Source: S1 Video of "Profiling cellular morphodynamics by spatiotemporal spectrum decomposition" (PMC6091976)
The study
The authors film Cos7 monkey kidney fibroblast-like cells, track the cell outline through time, and break the local edge velocity into frequency and amplitude components to describe how cells and parts of cells move.

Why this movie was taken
It is one example from the unstimulated, spontaneously moving control cells, with no light inhibition. Cells sat on fibronectin-coated coverslips and were imaged by epifluorescence with a 40x objective. Grey is fluorescence, most likely mCherry-lifeAct (labels actin), which the methods give for the control cells; the caption does not name it. Coloured lines are computer-segmented cell outlines, coloured by time from blue (0 min) to red (30 min), and they build up on the image. The grey cell image looks the same in the first and last frames, so it may be a still of the start with only the outlines advancing; this is unsure. Single panel. Images were taken every 10 s; the 91 movie frames span 30 min, so about 20 s per frame. Printed clock 00:00 to 30:00. Scale bar 20 µm.

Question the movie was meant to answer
How does the cell edge move over 30 min, and how does this motion compare between parts of the edge and over time?

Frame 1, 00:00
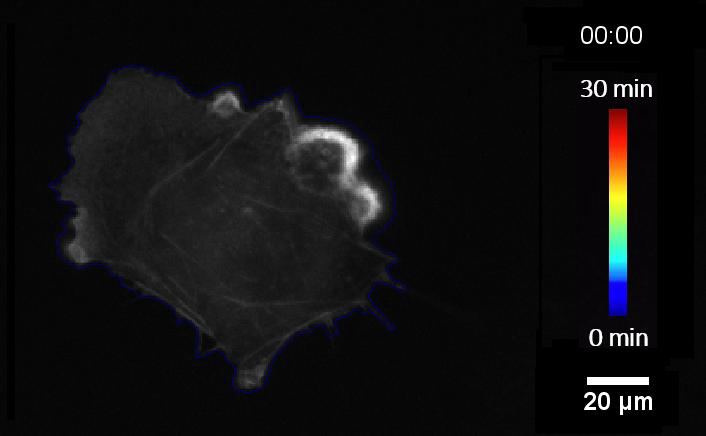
This is a single Cos7 cell spread on fibronectin, and its outline is set by a contest between actin assembly and contraction. In such cells, Rac and Arp2/3 typically drive branched actin growth that pushes lamellipodia outward. Myosin II pulls on bundled filaments anchored through integrin adhesions, drawing back poorly held edge. The experiment asks how these processes play out along the perimeter over 30 minutes in an unstimulated cell, by following local edge velocity.

The cell, roughly 100 µm across, already has distinct edge regions. Actin, probably reported by lifeAct, is most concentrated in two adjoining curved bands on one flank, with smaller patches at a few other protrusions. These bands are probably ruffles or thick, folded lamellipodia, where dense actin and extra height both add signal. The traced edge lies several micrometres beyond them, so either a thin, dim margin or out-of-focus glow surrounds them. A broad lobe on the opposite flank is dim and flat, like a spread lamella. Elsewhere, stress fibres run along inwardly curved edges between pointed corners, suggesting tension between adhesions. Thin spikes there could be retraction fibres or filopodia. One outline cannot yet show which regions are advancing.

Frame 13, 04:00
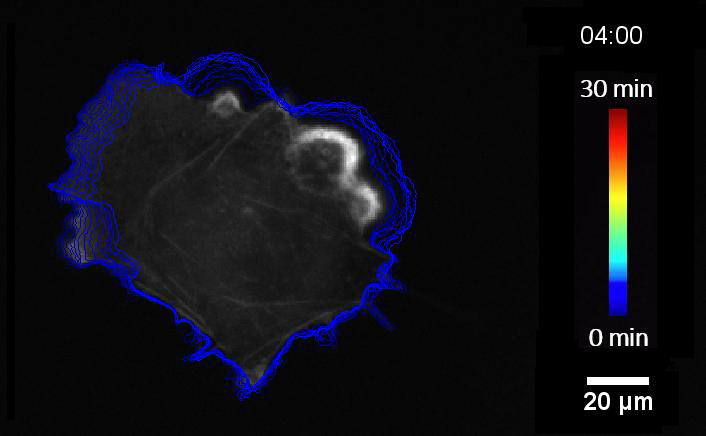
The cell is protruding on one flank while its opposite lobe withdraws, so protrusion and contraction are separated around the perimeter. Beside the small actin patch, an arc of edge pushes out about 10 µm, mostly within the first 3 minutes, then slows sharply so that its outlines crowd together. The margin beyond the two bright bands advances about 5-7 µm, consistent with branched-actin assembly in a lamellipodium there.

The broad, dim lobe holds at first, then draws in about 12 µm, mostly after 2 minutes. The notch and actin-rich foot below it start earlier and recede about 15-19 µm. The pointed corner between them holds for more than 2 minutes, then follows but stays outermost, probably slowed by adhesions. Myosin II pulling on weakened adhesions could drive this, perhaps under Rho control. The stress-fibre-lined edges barely move, suggesting that tension and anchorage balance, although a long thin spike near the front disappears early, as a retracting filopodium or retraction fibre would.

The actin picture has not changed despite this movement, so it is a starting still and cannot show current actin.

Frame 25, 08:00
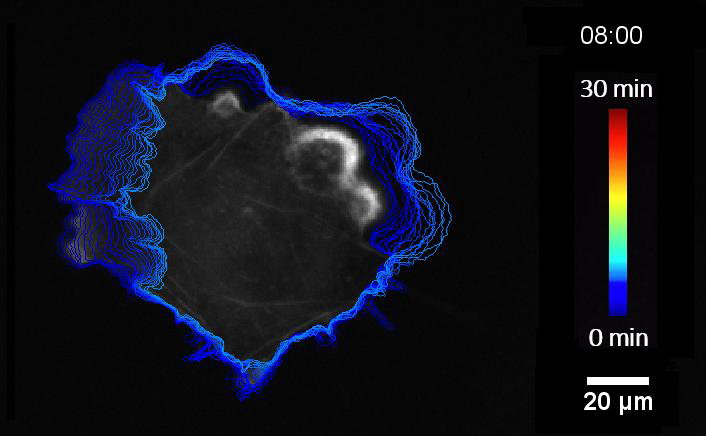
The cell is now moving toward one side: its rear collapses inward while its front keeps growing. The broad lobe withdraws about another 15 µm and the notch below it recedes a similar distance, mostly before 6 minutes. By 8 minutes both edges have slowed, their outlines crowding together. The corner that lagged earlier draws in by about 13 µm too, yet still stands roughly 10 µm outside its neighbours, so its anchorage seems to yield gradually rather than let go. The retreating edge becomes scalloped, with inward pockets between lagging points, as expected if myosin II contraction pulls membrane past uneven adhesions. The stress-fibre-lined tip also pulls back about 7 µm, while its sides barely move.

On the opposite flank, the single advancing front splits into two lobes around a nearly stationary cleft. The upper lobe pushes out first and then slows; the lower starts after 5:20 and gains about 10 µm in two steps with a pause of about a minute. Rac-driven actin assembly probably fires in local bursts, although local adhesion or membrane tension could also set the cleft. The earlier small arc peaks near 5:40 and then draws back about 4 µm, so protrusion there has already given way to retraction.

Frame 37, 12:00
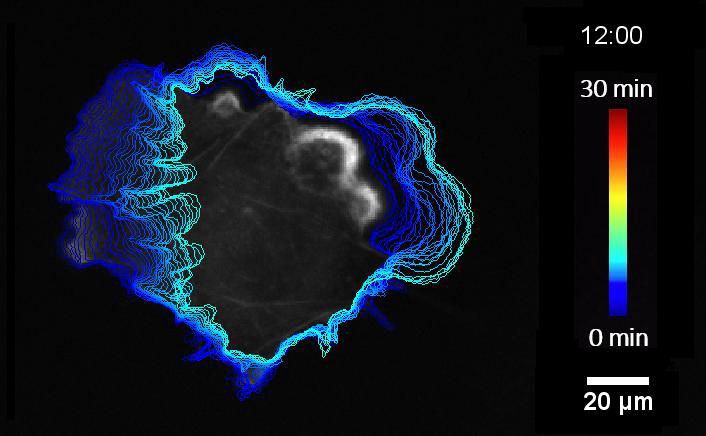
The cell keeps translocating, with its rear withdrawing as its front broadens. The rear continues inward at a somewhat lower pace, its deepest pockets receding about another 12 µm. Narrow points between them lag behind, so the scallops deepen into fingers. These are probably membrane drawn out as retraction fibres from persistent adhesions while myosin II contraction pulls the intervening edge inward. Retraction also spreads around the corner into part of the previously quiet, stress-fibre-lined side, which gives way by about 8-11 µm, suggesting that its anchorage is yielding.

At the front, the cleft partly fills: it advances about 8 µm, mostly before 10 minutes, while the upper lobe gains a few micrometres and slips back after 11:00. A dip of about 4 µm still separates the lobes. Actin assembly has probably spread into the cleft, although easing of local adhesion or tension could also let it catch up. The lower lobe gains about 7 µm outward and widens sideways.

The small arc loses a further 3-4 µm with a jagged edge, so its protrusion was a transient burst, unlike the sustained main front.

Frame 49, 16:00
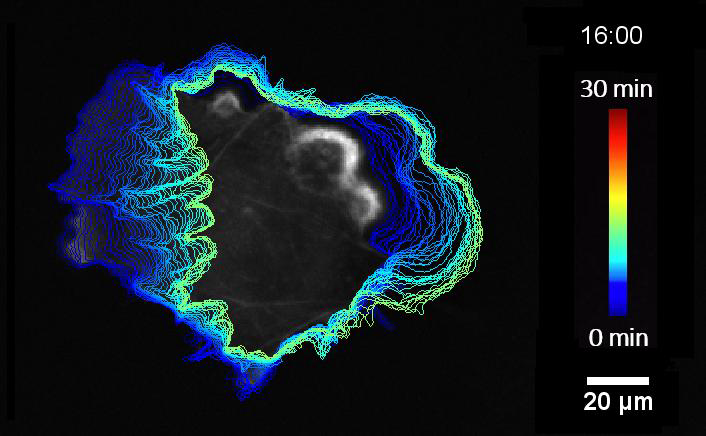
The cell's advance is slowing and turning sideways, while its rear keeps contracting at a reduced pace. The rear pockets recede only another 4-6 µm. The two lagging points in the upper half catch up by about 10 µm, making the scallops there shallower, whereas the two lower points move only 2-3 µm and remain as fingers. Adhesions holding the upper points are probably releasing, letting myosin II tension pull that margin straighter, while the lower ones still hold. The upper rear corner also stays put, so its anchorage seems to persist.

At the front, the lower lobe gains just 3-4 µm at its tip but spreads about 8-10 µm along its lower flank, mostly before 14 minutes. Small jagged protrusions then appear along the neighbouring stress-fibre-lined edge, as if actin assembly were spreading laterally, perhaps through Rac activity. The upper lobe, having slipped back just before 12 minutes, now holds within 1-2 µm. The dip between the lobes deepens slightly as the lower one advances, so the two still move independently. The small arc, after its reversal, changes little.

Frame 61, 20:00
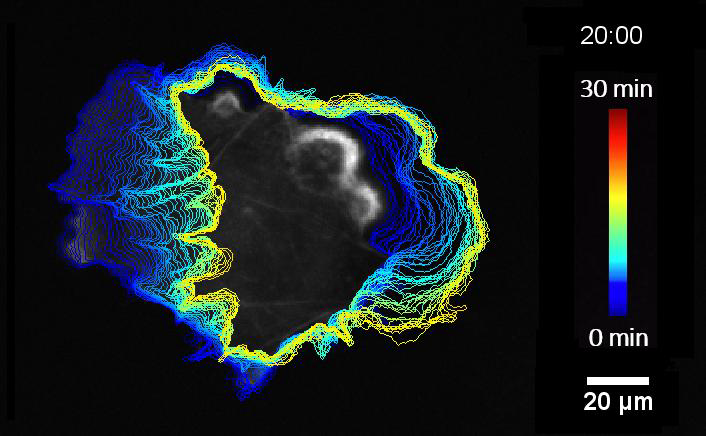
The cell has nearly stopped advancing straight ahead and is putting its protrusion into the side of the front, so its leading edge is rotating. The lower lobe gains less than 1 µm at its tip, while its lower flank spreads up to about 10 µm in thin, jagged steps. The farthest outlines there appear around 19:00 and part of that sheet then falls back about 4 µm, as expected of a thin lamellipodium that extends but adheres poorly; tracing error at a dim margin could exaggerate this. Actin assembly has probably shifted sideways here. The upper lobe, which had been holding, gains a few micrometres along its top.

At the rear, contraction splits by region. The upper half moves little and is nearly straight, whereas the lower pockets cut in another 4-7 µm while the points between them stay out. The scallops there therefore deepen, which fits adhesions that released above but still hold below. The small arc remains quiet.

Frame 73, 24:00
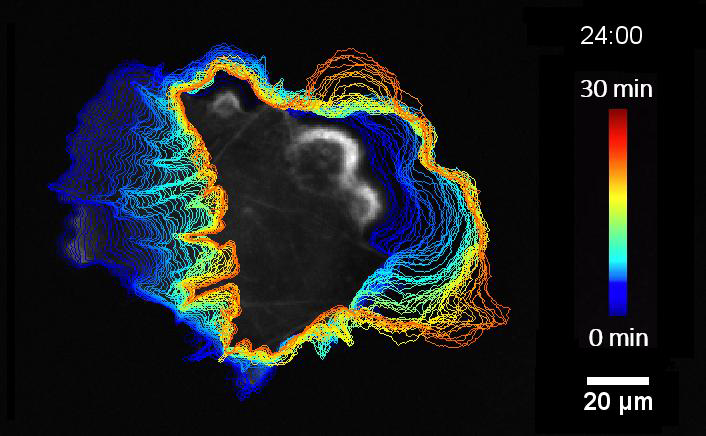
The cell now puts most of its protrusion into two new, separate sites while its old leading edge stalls, so it is losing its single direction of travel. On top of the upper lobe, a dome about 30 µm wide pushes out roughly 15 µm. It grows quickly until 21:20, pauses, surges again by 22:40, then slows. The slight regain noted at 20:00 was probably its start. Such a localized, stepwise rise suggests a burst of Rac- and Arp2/3-driven actin assembly, although a local drop in membrane tension could also permit it.

The outer corner of the lower lobe draws out about 12-14 µm into a point, but its flank nearer the stress fibres slips back about 5 µm. That supports poor adhesion of the jagged sheet there.

The rear nearly halts: pockets deepen only 1-3 µm while the points between them hold, so this new protrusion is not matched by comparable withdrawal. The cell is probably spreading more than translocating.

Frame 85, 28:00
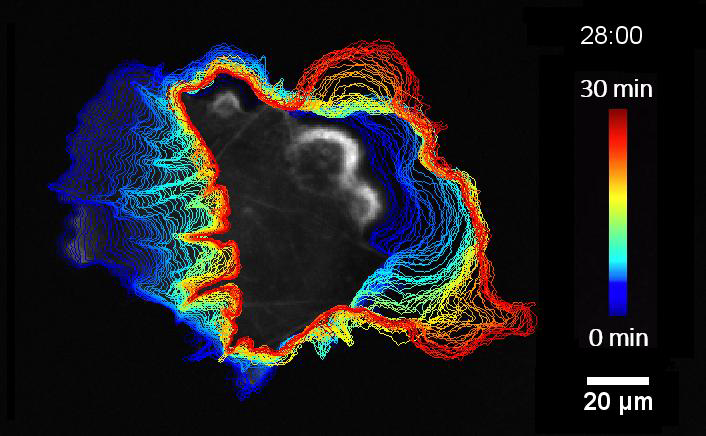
The cell keeps feeding the two side protrusions while the rest of its perimeter idles, so it is still spreading in two directions rather than restoring one front. The dome's top holds until about 26:20, then gains only about 2 µm, with small reversals. Its two sides behave differently: the side toward the rear flares out about 5 µm soon after 24:00 and then falls back, whereas the side toward the old front advances about 6 µm. Growth has thus turned sideways toward the front, which fits actin assembly spreading along the membrane, although local adhesion could also decide which side is kept.

The corner of the lower lobe lengthens by about 8 µm, mostly before 26:40, becoming a narrow, blunt arm. Its later stall is uncertain because it reaches the edge of the imaged field. The bulge beneath it gains about 4-5 µm by 25:20, then fluctuates without net advance, as expected if protrusion and retraction nearly balance there.

The old front between these sites barely moves. Rear pockets deepen only 1-2 µm and their fingers persist, so contraction there is probably held by the remaining adhesions. The upper rear corner shifts out by about 4 µm near 28:00, which may be tracing noise at a dim margin.

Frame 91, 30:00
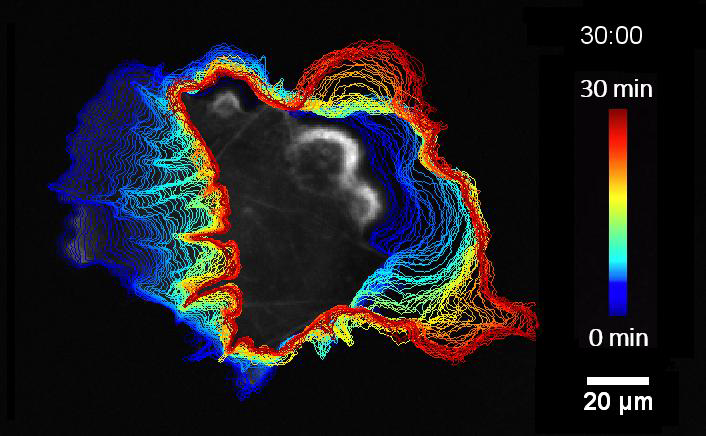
The cell ends the recording nearly paused, with only small fluctuations along most of its edge. The dome's top holds, while the side facing the old front pushes out another 1-2 µm. Its burst of actin assembly is therefore probably fading, with some spread along the membrane, although rising membrane tension could also stall it. The arm still meets the edge of the imaged field and is somewhat wider there; in a wider view of the same cell from this study its tip grows about 4 µm farther, so this site has not stopped. The bulge beneath it gains at most about 1 µm, and the old front and the rear fingers hold.

Over 30 minutes, this unstimulated cell drew its rear in by roughly 40-55 µm, mostly in the first half, and advanced its front by about 30 µm before growth moved to the two side protrusions. Sustained rear contraction, intermittent lobes and a nearly static stretch of stress-fibre-lined edge thus coexisted in one cell. That suggests local control of actin assembly, myosin II contraction and adhesion, but outlines alone cannot identify the signals.

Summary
A spread Cos7 cell moves when actin assembly pushes some of its edge outward while contraction pulls in edge whose adhesions yield. At 00:00 this cell had actin-rich bands on one flank and a broad, dim lobe opposite. By 08:00 it was polarized: the lobe was withdrawing and the front had split into two lobes. The rear receded about 45 µm by 16:00, leaving fingers between deepening pockets, probably where adhesions resisted myosin II. The front advanced nearly 30 µm, the cleft between its lobes partly filling by 12:00 but never closing. A smaller arc protruded until about 5:40 and then retreated.

After 16:00 forward advance faded and growth moved sideways. From about 20:00 a dome rose on the upper lobe and the lower lobe drew out an arm, while the rear nearly stopped. By 30:00 most of the edge was quiet. Local Rac/Arp2/3 and Rho/myosin activity would explain this, and in other mammalian cells Rac activity tracks local protrusion and Rho activity follows in retraction (PMC10724141), but neither was measured here.

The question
The movie answers this partly. It clearly shows that edge motion differs by region and time. The rear retracts persistently, fastest at about 5 µm/min near 5 minutes, averaging almost 3 µm/min until 16:00 and well under 1 µm/min afterwards (frames 08:00, 16:00, 24:00). The front advances more slowly, in lobes that start and stop independently (08:00, 16:00). The dome and arm appear late, in bursts (24:00, 30:00). Stress-fibre-lined edge moves little, although its tip and the stretch beside the rear partly yield. The edge thus mixes slow, sustained motion with shorter fluctuations. The study's quiescent cell gives a useful contrast: its outline turns over about a third as much area per minute and its centre hardly shifts. Outlines alone do not give the frequency spectrum, crowded lines hide fast reversals, and one active cell cannot show what is typical.

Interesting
1. The starting actin still does not predict direction, because patches at the rear notch and lower tip lay where edge retracted. Live frames of this same cell elsewhere in the study do relate the two: of the brightest tenth of edge segments, about 79% advanced in the next minute, against 33% of the rest, and the brightest segments had advanced even faster in the minute before. Bright patches appear in the lower lobe, its lower flank, the dome and the arm's base as each grows. Bright actin therefore mostly marks edge that is already protruding. Fairly confident for this cell; test cause with Arp2/3 and myosin II markers.

2. Rear fingers recurred roughly 10-17 µm apart, and the two lower ones persisted from about 12:00 to 30:00 while the upper ones were pulled in by 16:00. Stable adhesions may divide the contracting margin into units. The pattern is clear, the cause probable; test by imaging paxillin, or by micropatterning fibronectin to see whether the spacing follows it.

3. The dome and arm grew after rear retraction had slowed. The cell's footprint fell by about 20% by 14-15 minutes, with withdrawal removing nearly twice the area the front added, then recovered to about 93% of its start by 30:00. The late spreading may restore footprint as contraction or tension relaxes; in neutrophils, membrane tension restrains actin assembly at a distance and prevents secondary fronts (PMC4900667). The area change is measured, the cause is a low-confidence guess from one cell; test with a membrane-tension probe, and with local Rho activation at the rear to see whether it suppresses late domes.

